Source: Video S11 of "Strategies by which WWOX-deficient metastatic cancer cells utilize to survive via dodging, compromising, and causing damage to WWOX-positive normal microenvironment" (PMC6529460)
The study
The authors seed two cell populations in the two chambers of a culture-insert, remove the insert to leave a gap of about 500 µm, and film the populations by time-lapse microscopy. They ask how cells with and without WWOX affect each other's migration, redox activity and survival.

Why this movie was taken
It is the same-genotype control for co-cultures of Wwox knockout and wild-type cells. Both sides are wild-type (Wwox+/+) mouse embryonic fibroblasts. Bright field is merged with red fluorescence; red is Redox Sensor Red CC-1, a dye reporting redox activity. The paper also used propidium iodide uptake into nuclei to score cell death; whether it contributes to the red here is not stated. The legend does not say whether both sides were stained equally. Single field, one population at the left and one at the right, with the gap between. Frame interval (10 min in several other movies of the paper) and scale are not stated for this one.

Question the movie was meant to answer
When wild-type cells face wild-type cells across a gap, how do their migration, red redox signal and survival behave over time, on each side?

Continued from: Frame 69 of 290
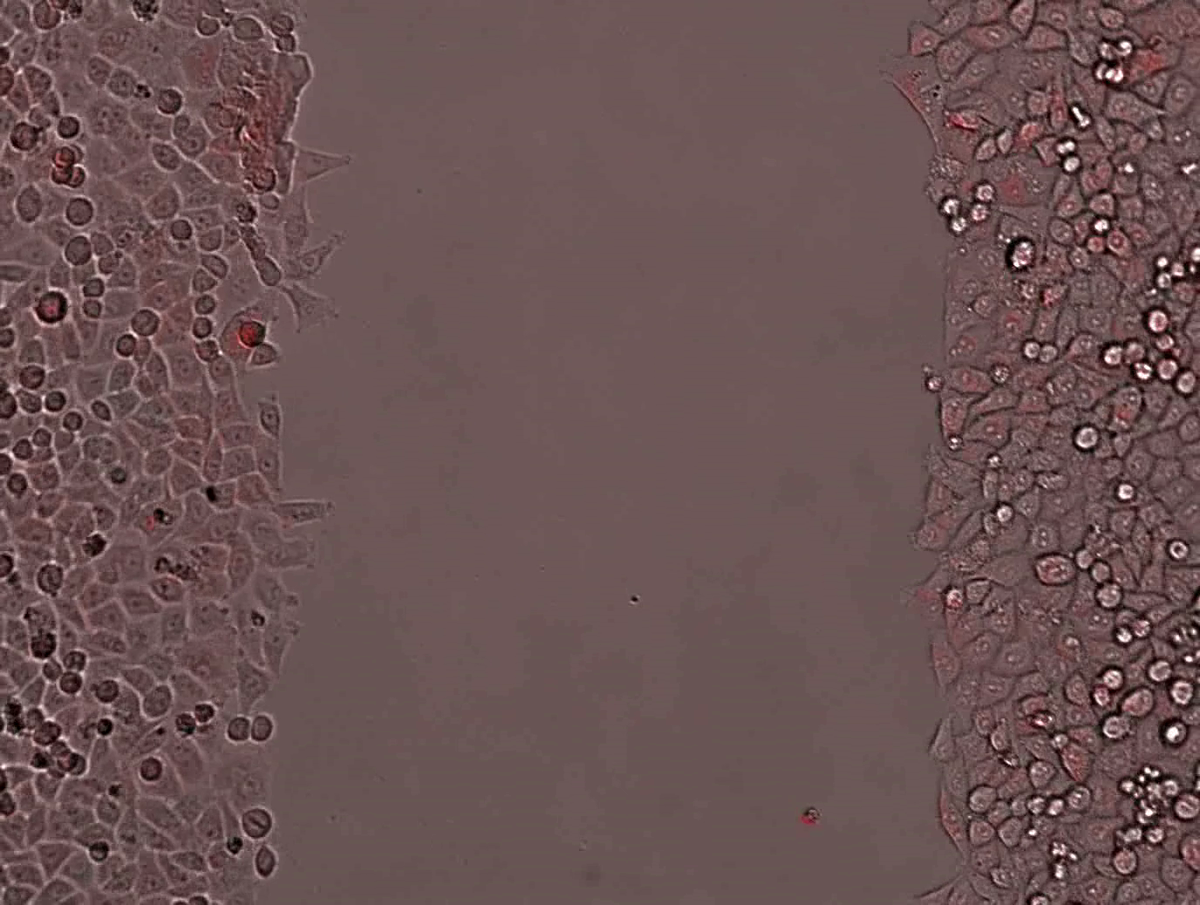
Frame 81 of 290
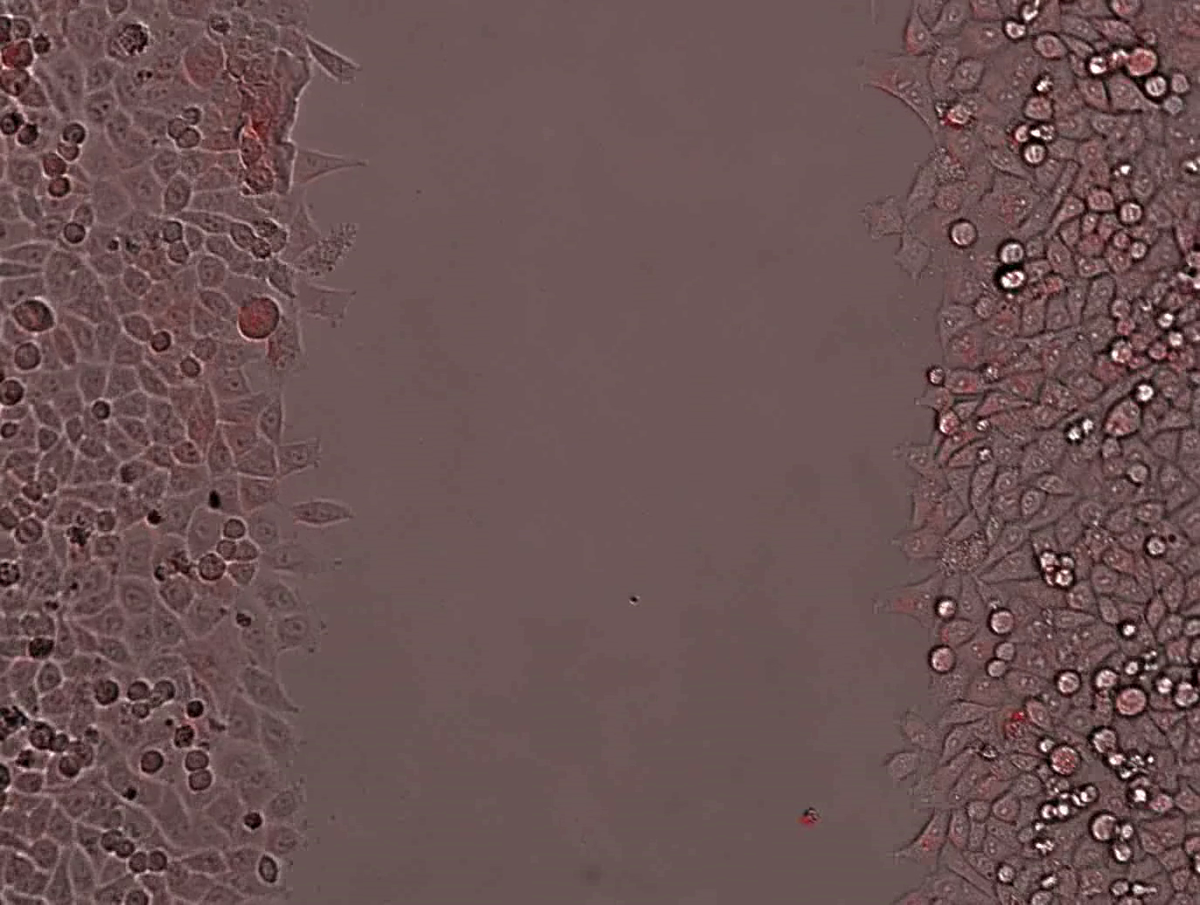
Division now feeds migration: cells leaving mitosis re-spread and move the left margin outward. The two round daughters at the lower left edge flatten into pointed cells within about six frames, as expected if mitotic exit restores adhesions and actin-driven protrusion. Just behind the mid-left margin, two neighbours round up nearly together, show probable metaphase plates, and divide within about two frames of each other, probably a coincidence of cell cycles.

Some edge cells loosen from the sheet. The mid-left spindle becomes lens-shaped with little contact behind it, and another spindle cell crawls out past the upper corner, consistent with the weak cell-cell junctions typical of fibroblasts.

The compact sphere over the dye-rich fan cell rejoins its flat sister, and by frame 79 they spread as one granular, dye-containing cell, so products of the three-way division appear to have fused again, as after failed cytokinesis. Almost at once the fan cell itself rounds into a smooth sphere larger than its mitotic neighbours: a polyploid cell in mitosis, or swelling before lysis. On the right, flat cells push out of the former upper recess and farther down, while two edge cells round up and a deeper refractile cluster suggests death. Redox Sensor Red CC-1 shows no coordinated change.

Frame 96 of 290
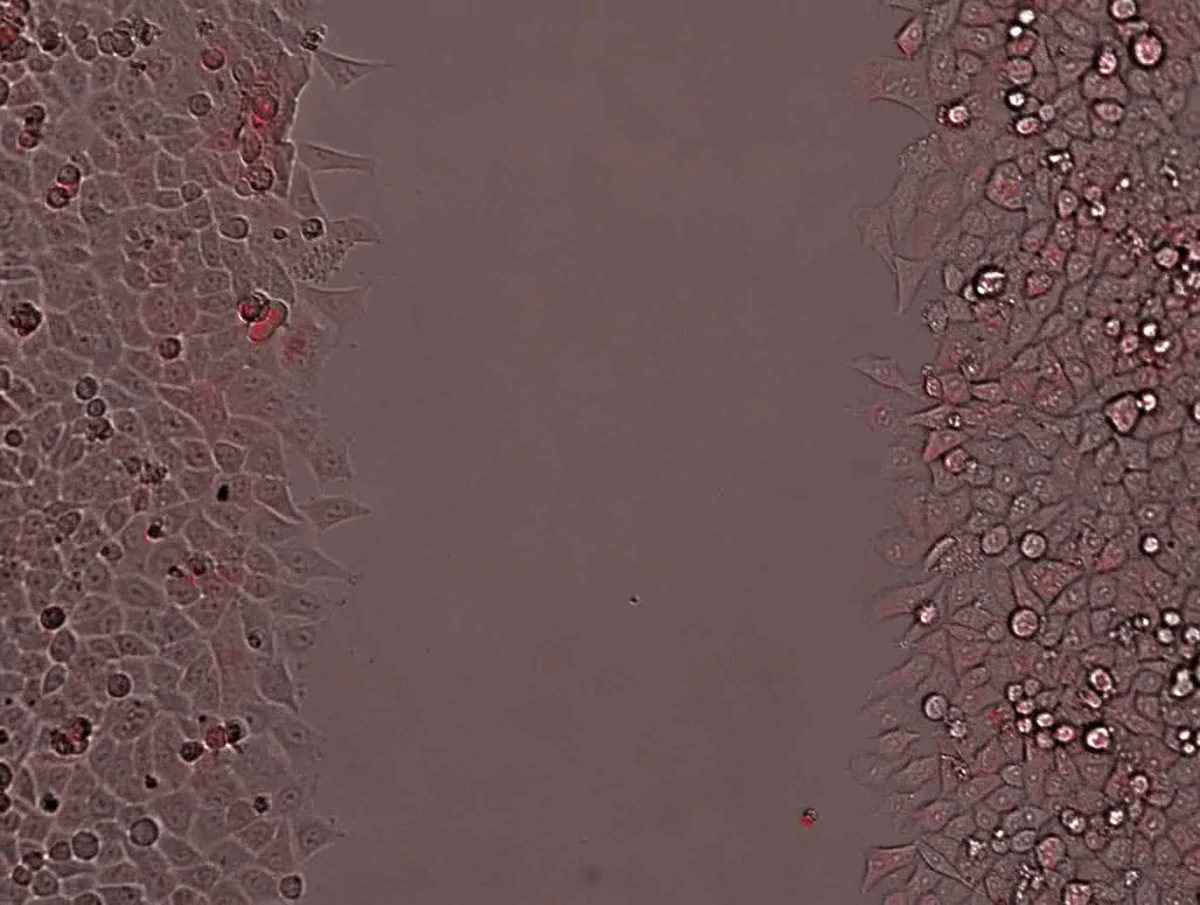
Migration now outpaces disruption of the left front, because most rounded fibroblasts behind it have flattened and now help fill the margin. The mid-left round daughters re-spread within about eight frames. The lens-shaped edge cell broadens into a triangle with a pointed front, and neighbours crawl up beside and below it. The spindle had therefore not simply escaped the sheet; the following cells caught up, probably by polarising toward free space. On the right, flat cells likewise push pointed processes outward, so both fronts advance, though raggedly.

The oversized dye-rich left sphere stays intact for at least five frames, then splits into about three lobes. One darkens and another becomes angular, favouring multipolar division of a polyploid cell with unequal daughter survival over simple lysis, though fragmentation remains possible.

Toward the lower left, several rounded cells form persistent dark, granular clumps with local red rims. They are probably dying, with red from retained or altered dye, or from propidium iodide if present. Neither sheet shows a concerted redox shift.

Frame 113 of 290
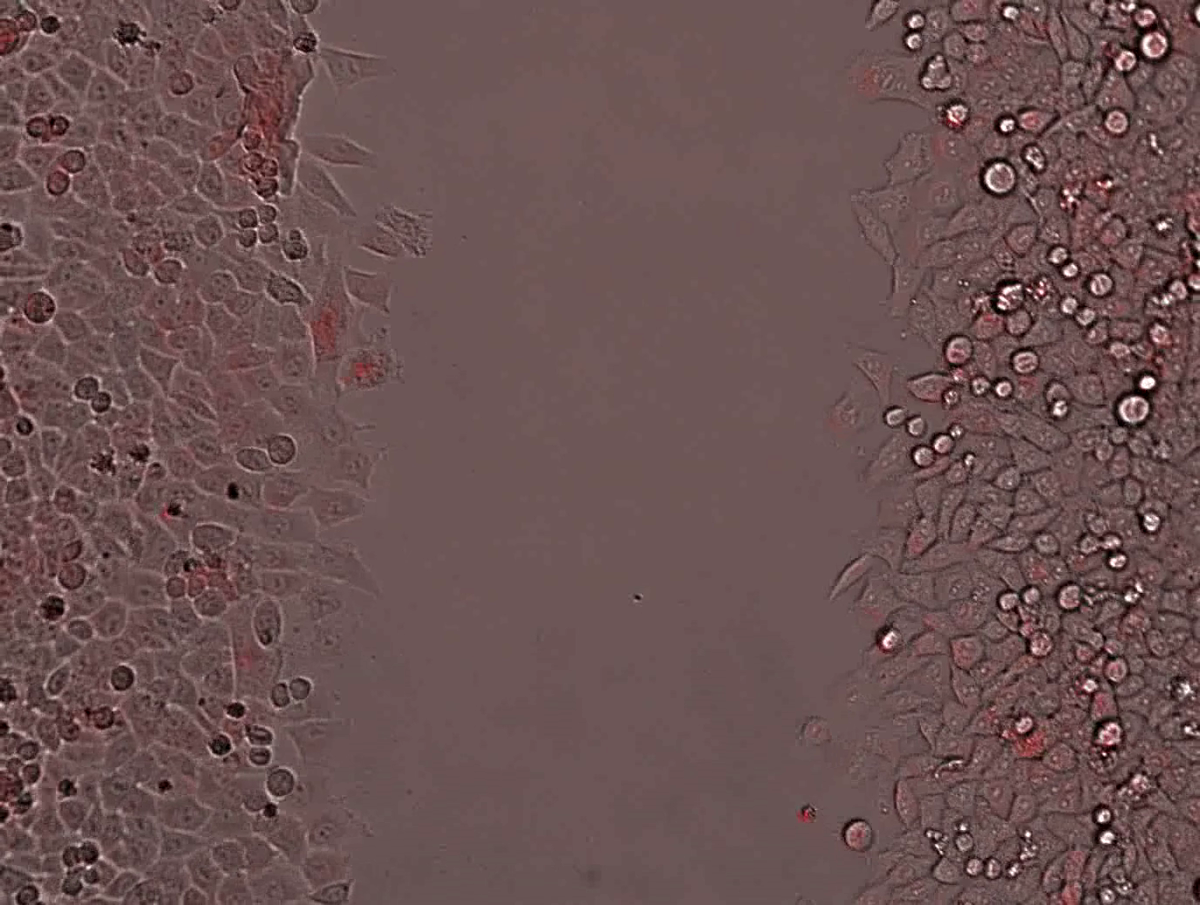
Both fronts keep advancing while fibroblasts near them divide. On the right, a spindle-shaped edge cell first stretches into the gap, then shortens, rounds and divides; a neighbour rounds with it, and by now four small round cells sit at that margin. Mitosis has paused protrusion there, while a tapered cell lower down lengthens outward. On the left, the front gains most in its upper middle, where a granular, probably vacuolated cell crawls well past its neighbours, so vacuolation need not stop migration.

The lobed dye-rich left cell becomes mainly one sphere with a smaller body beside it, then flattens and elongates within about three frames. Its main body therefore survived, so failed cytokinesis or very unequal division now fits better than fragmentation.

A large flat cell behind the upper right margin becomes an oversized sphere and stays undivided, perhaps in delayed mitosis or swelling. Granular red patches deeper on the right suggest local death or dye uptake, not a shared redox response.

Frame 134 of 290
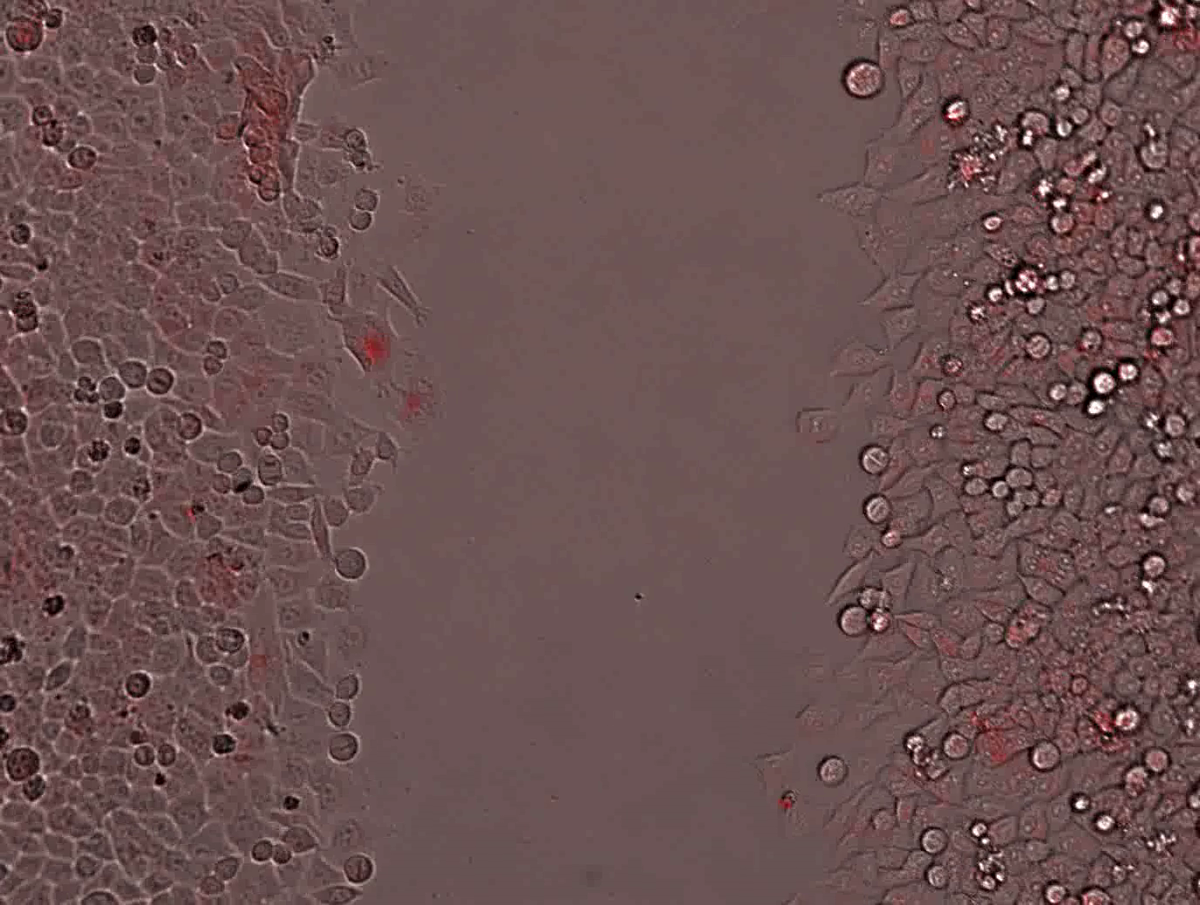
The fibroblasts that lead the fronts keep migrating, but many edge cells now leave migration to divide. Along the lower left margin, lamellae give way to a row of round cells, stalling the front there. Higher up, one round edge cell yields two daughters within about three frames. The two dye-rich left cells stay spread and crawl outward, so strong Redox Sensor Red CC-1 signal does not mark cells unable to migrate or about to die.

On the right, the four small daughters re-spread within a few frames, while upper and lower cells extend pointed or broad lamellae. Two other edge cells then round up with plate-like bars, probably at metaphase.

The oversized right sphere also shows such a bar, then abruptly breaks into a refractile cluster. It probably died during or just after an abnormal mitosis, making simple swelling less likely. Its remains redden only later, so dye or propidium iodide uptake after death fits better than a preceding redox burst.

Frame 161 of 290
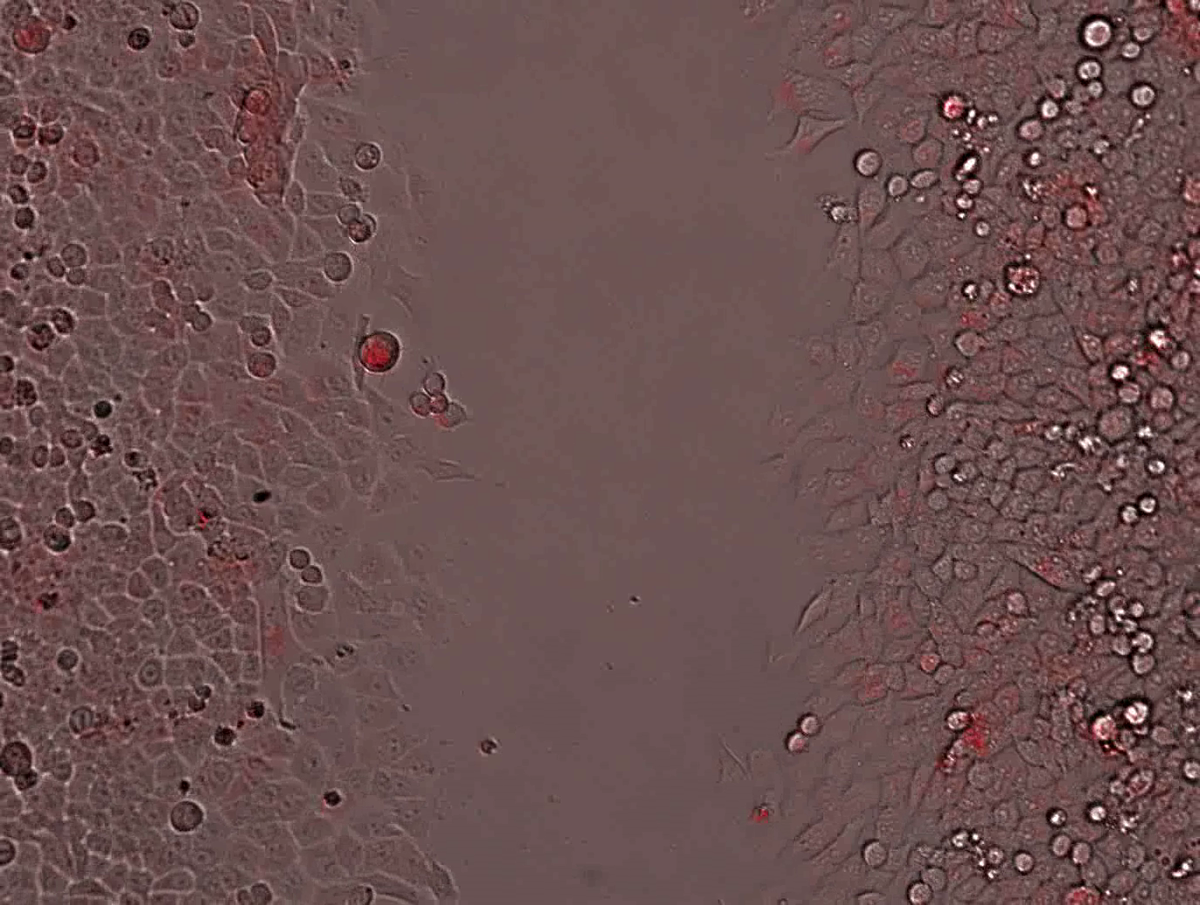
Cells leaving mitosis now drive both fronts inward. The row of round fibroblasts that stalled the lower left margin flattens by about halfway through the interval, and its cells re-spread into lamellae well beyond the old edge. On the right, the two edge cells with plate-like bars divide within five frames. The large sphere farther up splits instead into about three bodies; within some ten frames at least two flatten and one stays round, as expected of a multipolar division with unequal daughters. Flat cells then fill these sites and advance. A deeper patch of small round cells also spreads into polygons, so most of them were viable.

The two dye-rich left cells stay spread at first, then round up close together in time. The lower one quickly gives three or four bodies, one apparently already flattening, which suggests multipolar division of a polyploid cell, though fragmentation is possible. The upper remains an oversized sphere, its Redox Sensor Red CC-1 probably concentrated by rounding.

One right edge cell blebs into a refractile cluster, probably dying. Scattered red patches within the right sheet look local, with no clear collective redox response.

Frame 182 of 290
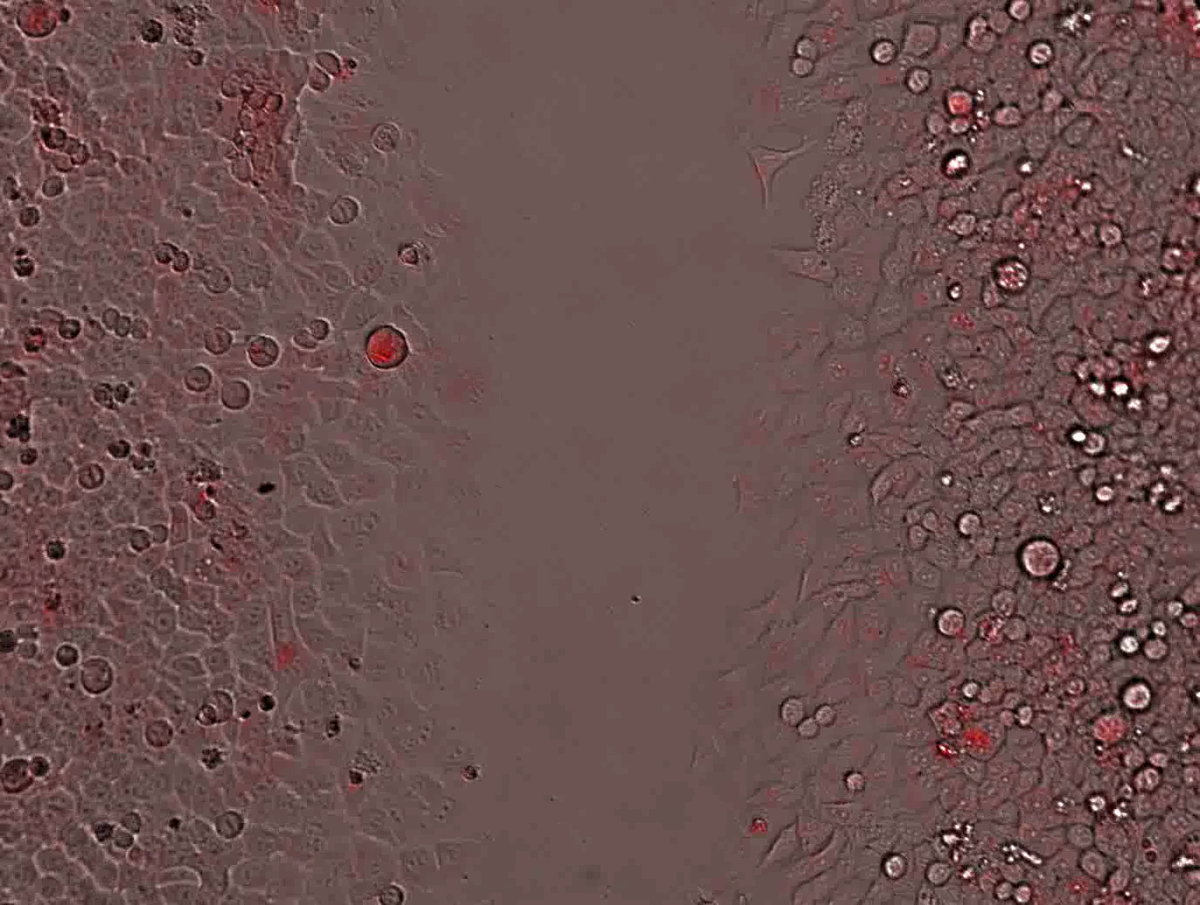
Both fronts keep advancing because cells leaving mitosis re-spread faster than new ones round up. On the left, the three or four bodies from the lower dye-rich cell give way to a flat, tapered cell within four frames, and faint Redox Sensor Red CC-1 patches later lie among spread cells at that margin. At least part of that cell's progeny is therefore viable, which favours multipolar division over fragmentation. Flattening would thin the dye and make it look weaker.

Its upper neighbour stays one intact, bright sphere throughout. Such a long hold suggests a prolonged mitotic arrest, perhaps at the spindle checkpoint, or a failing cell that has detached.

On the right, upper edge cells spread pointed lamellae into the gap, while a large flat cell deeper in becomes an oversized sphere within about four frames, probably another polyploid mitosis. Near the lower margin, three small round cells appear where one was, possibly a tripolar division. A left cell near the lower margin turns granular, probably dying. Red changes remain local.

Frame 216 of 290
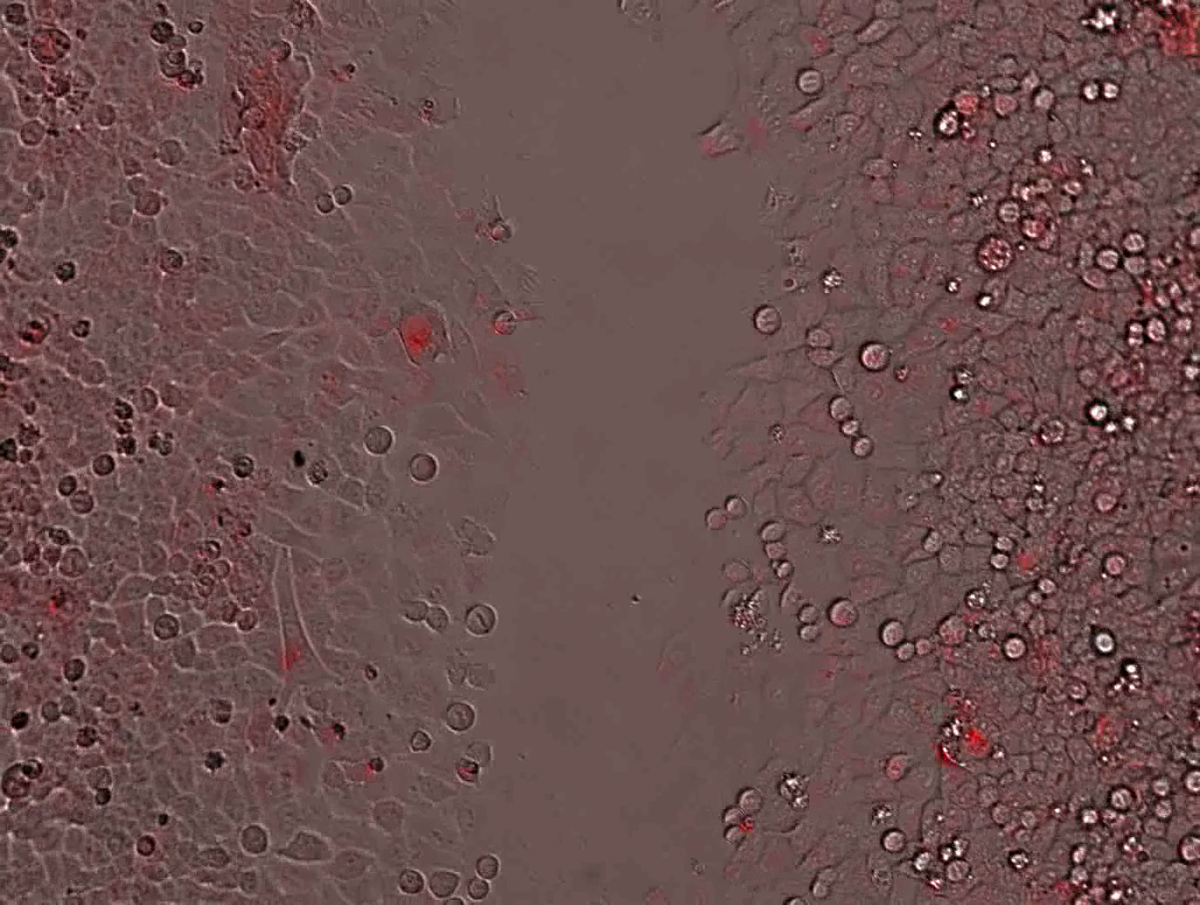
Fibroblasts on both fronts are again leaving migration to divide, so the gap narrows more slowly than before. Flat edge cells first push outward on both sides; in the second half of the interval, round cells and pairs accumulate along the right margin and lower left edge. One left edge cell shows a probable metaphase plate, and several pairs look like fresh daughters. An upper right cell still crawls well ahead of its neighbours.

The upper dye-rich left sphere loosens, with a small body beside it, then flattens into a broad cell over roughly 15 frames. It was therefore neither dying nor detached, as I had allowed; it probably slipped out of mitotic arrest or divided very unequally. Its Redox Sensor Red CC-1 persists after spreading.

On the right, the oversized sphere splits into about three bodies after some 12 round frames. Within eight more frames they fuse into one large and one small body, and the large one flattens into a cell, so multipolar division with failed cytokinesis fits better than fragmentation. A cell nearer the edge becomes a persistent granular cluster, probably apoptotic. Red signal creeps up slowly in both sheets, which may simply follow crowding and cell thickness; no sudden, shared redox response appears.

